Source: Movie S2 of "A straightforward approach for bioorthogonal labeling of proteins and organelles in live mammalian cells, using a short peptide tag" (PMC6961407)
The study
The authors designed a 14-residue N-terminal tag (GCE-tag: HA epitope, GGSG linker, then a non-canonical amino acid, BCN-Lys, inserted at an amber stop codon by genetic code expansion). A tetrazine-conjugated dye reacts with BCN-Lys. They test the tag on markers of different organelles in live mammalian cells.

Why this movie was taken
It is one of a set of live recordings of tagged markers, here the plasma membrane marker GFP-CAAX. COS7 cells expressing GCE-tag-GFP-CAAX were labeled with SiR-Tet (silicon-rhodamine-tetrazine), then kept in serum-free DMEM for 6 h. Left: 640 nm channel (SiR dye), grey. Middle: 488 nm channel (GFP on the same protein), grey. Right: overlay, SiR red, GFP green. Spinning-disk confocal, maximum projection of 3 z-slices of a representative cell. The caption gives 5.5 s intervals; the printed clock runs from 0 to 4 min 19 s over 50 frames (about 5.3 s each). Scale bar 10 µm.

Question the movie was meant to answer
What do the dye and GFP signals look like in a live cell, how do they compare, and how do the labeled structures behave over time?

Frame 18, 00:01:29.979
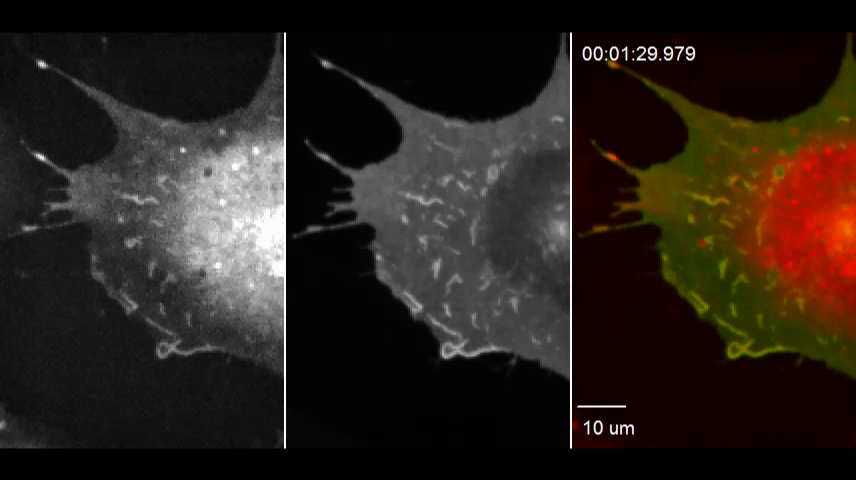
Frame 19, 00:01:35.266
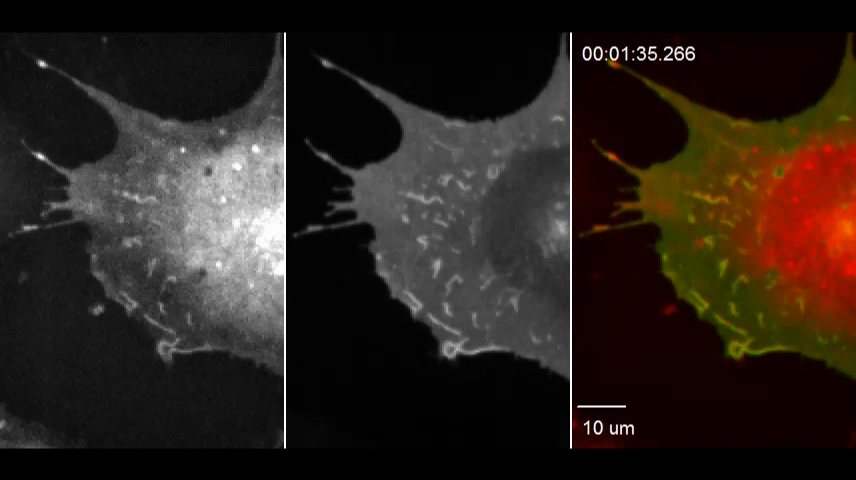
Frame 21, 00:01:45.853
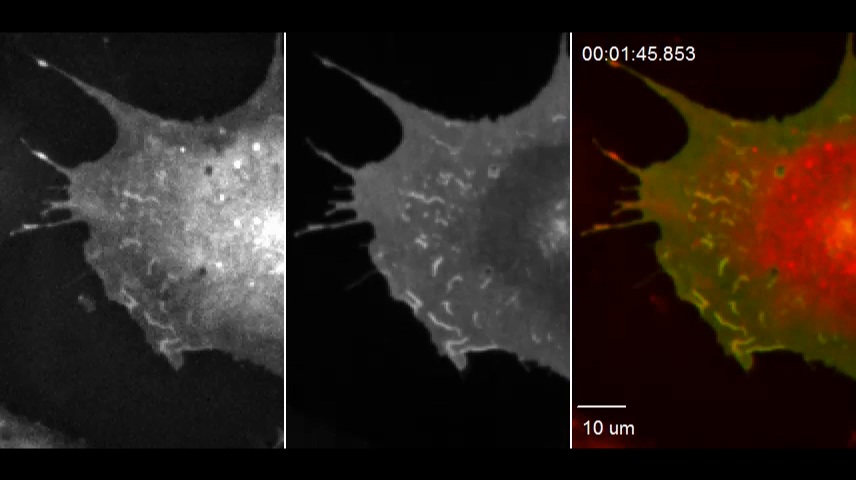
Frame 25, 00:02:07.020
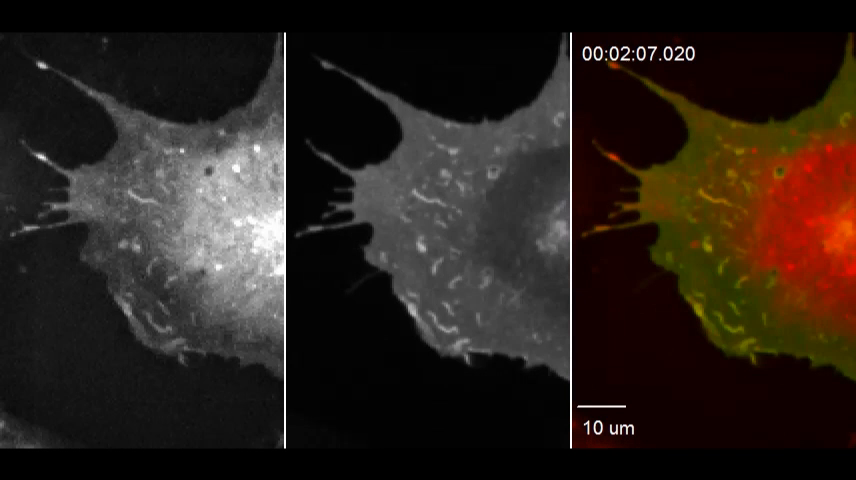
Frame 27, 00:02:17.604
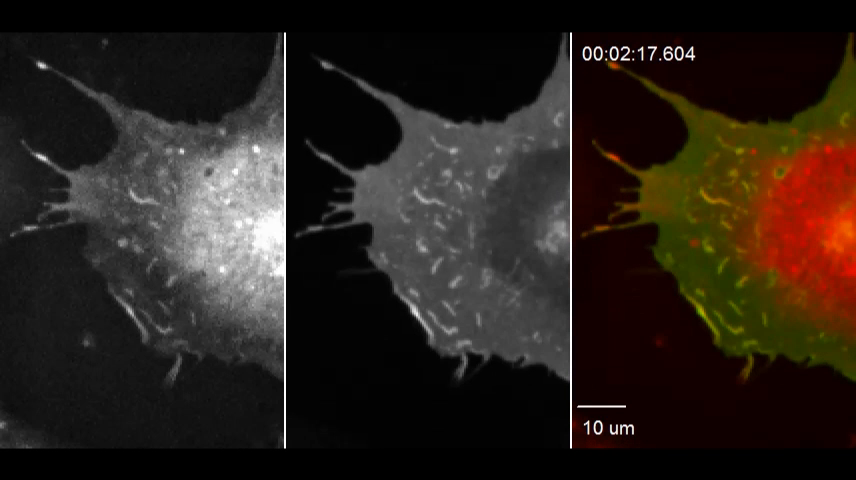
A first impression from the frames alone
A marginal ruffle fold is left behind and becomes a long-lived segment inside the cell. Seen: the straight-to-curved fold at the lower edge at about 1:14-1:46 stays at almost the same site while the sheet spreads beyond it (1:51-2:07). A segment remains there, bending but not leaving, until 4:19. Inference: at least some of the unexplained curved segments originate as edge folds that the advancing edge passes, and then become anchored. This would favour dorsal folds over endosomal tubules for this class and would make them a membrane store. The notes describe both stages but do not connect them.

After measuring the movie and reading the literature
A membrane ridge persists behind a moving edge
In one live cell, one bright membrane ridge lying just inside the edge lasted the whole four-minute recording while the edge moved back and forth, and one other ridge moved from the margin several micrometres inward.

What cannot be tested comes first: these projections carry no height, no surface probe and no actin marker, and no second plasma-membrane movie exists in the set. Everything below is one cell.

The first reader proposed that a fold at the lower margin is passed by the advancing edge and becomes a long-lived interior segment. The persistence is real. A bright ridge parallel to the margin is present from the first frame and forms one unbroken line in GFP and SiR through 50 of 50 frames, with no step above 0.42 µm. Meanwhile the edge retracts and re-extends: the gap is at least 5.0 µm, then 2.3, 4.8, 3.3 and 5.4 µm. From frame 19 the middle stretch is a separate segment, followed to the end.

The overtaking is not seen for this ridge. Its midpoint is already inside a thin sheet in frame 1. The curled ring is not its source; the ring becomes protrusions and disappears. A neighbouring ridge does give the predicted event: it leaves the margin and drifts about 5 µm inward while the edge there recedes only slightly. A third bright fold is gone by frame 40 with no obvious segment left. So 1 of 3 folds clearly goes from margin to interior, and 'anchored' does not hold in general. Even the main segment bends and shifts: its overlap with itself falls to a median of 0.22 over 20 frames. Only 3 of 11 to 3 of 21 interior segments back-track to a margin object, one of them wrongly.

Focus was the main artefact risk. Lamellar SiR oscillates with a period of about 80 s. Edge position is uncorrelated with it, and the gap changes between frames at similar SiR level. Ridge and edge positions have a weak borderline correlation, so complete independence is not claimed. Attempts to read height from the oscillation gave contradictory results and were dropped.

The likeliest reading is ordinary ruffle biology: plasma-membrane ridges standing behind a cycling lamellipodium, some carried inward. Dorsal position, openness to the outside and any membrane-store role are inferences. A surface-connected tubule, a sealed fold or a ventral fold remains possible.

Figs. 3 and 7 and the searched text do not discuss this; supplement figure pages were not viewed. An osteoblast topography study already suggests that ruffles stay behind after failed lamellipodia and store membrane. What is left as new is a live lineage of two ridges in one COS7 cell. The three other movies opened mark no plasma membrane.

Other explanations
1. Fold vanishes and another segment appears at the site: for the main ridge, unbroken in 50 frames, per-frame overlap at least 0.72 from frame 19; against this rejection, overlap at long gaps is low, so continuity rests on 5 s steps. 4%.
2. Focus artefact: oscillation is real; edge uncorrelated and gaps differ at matched SiR level. 5%.
3. Surface-connected tubule (compare PMC11006906), or a fold sealed into a tubule or macropinosome: no surface probe; unbroken lineage and no visible fission weigh mildly against. 20%.
4. Ventral fold or adhesion-linked structure: main ridge nearly stationary (for), second ridge slides inward (against); height unknown. 15%.
5. All interior segments arise this way: not supported (3 of 11 to 3 of 21 reach a margin object, one of the three doubtful).

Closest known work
Nearest: PMC7961864 (opened at passages): SICM of osteoblasts; says ruffles may act as membrane storage and considers that they 'remain behind after unsuccessful lamellipodia formation', calling the alternative rather unlikely. Same idea, inferred there from topography and cell area. Left as new: a time-resolved lineage of two ridges in one COS7 cell with a membrane marker.
PMC11507850 (passages): edge ruffles fold backward, sometimes wave toward the cell centre, form within about 1 min and cycle; same class, here one lasts over 4 min.
PMC8042924 (passages): ruffles arise dorsally or lift off from lamellipodia under Rac1 activation; 3D and induced.
PMC8355319 (passages): ruffles recede or form macropinosomes; a competing fate.
PMC11006906 (passages): PM-connected RAB10 tubular reservoirs; similar look possible, different origin.
PMC7443568 (passages): ridged surfaces in all cell types examined live, in work it cites; no lineage in the passages read.

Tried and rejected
Height from focus: interior-segment signal falls as lamellar SiR rises (rho -0.84), but adherent fibres do the same (-0.28 to -0.76) and debris gives no direction (-0.16, p 0.26). For the main ridge in frames 19-50, GFP excess falls with SiR level (-0.39) while SiR excess rises (+0.36), and the frame-difference correlation is nil (-0.06); dropped. Automated tracking before frame 19 merges the fold with the margin and jumps, so kymographs were used. Margin origin of the C-shaped segment rejected; its edge values are clipped by the profile window.

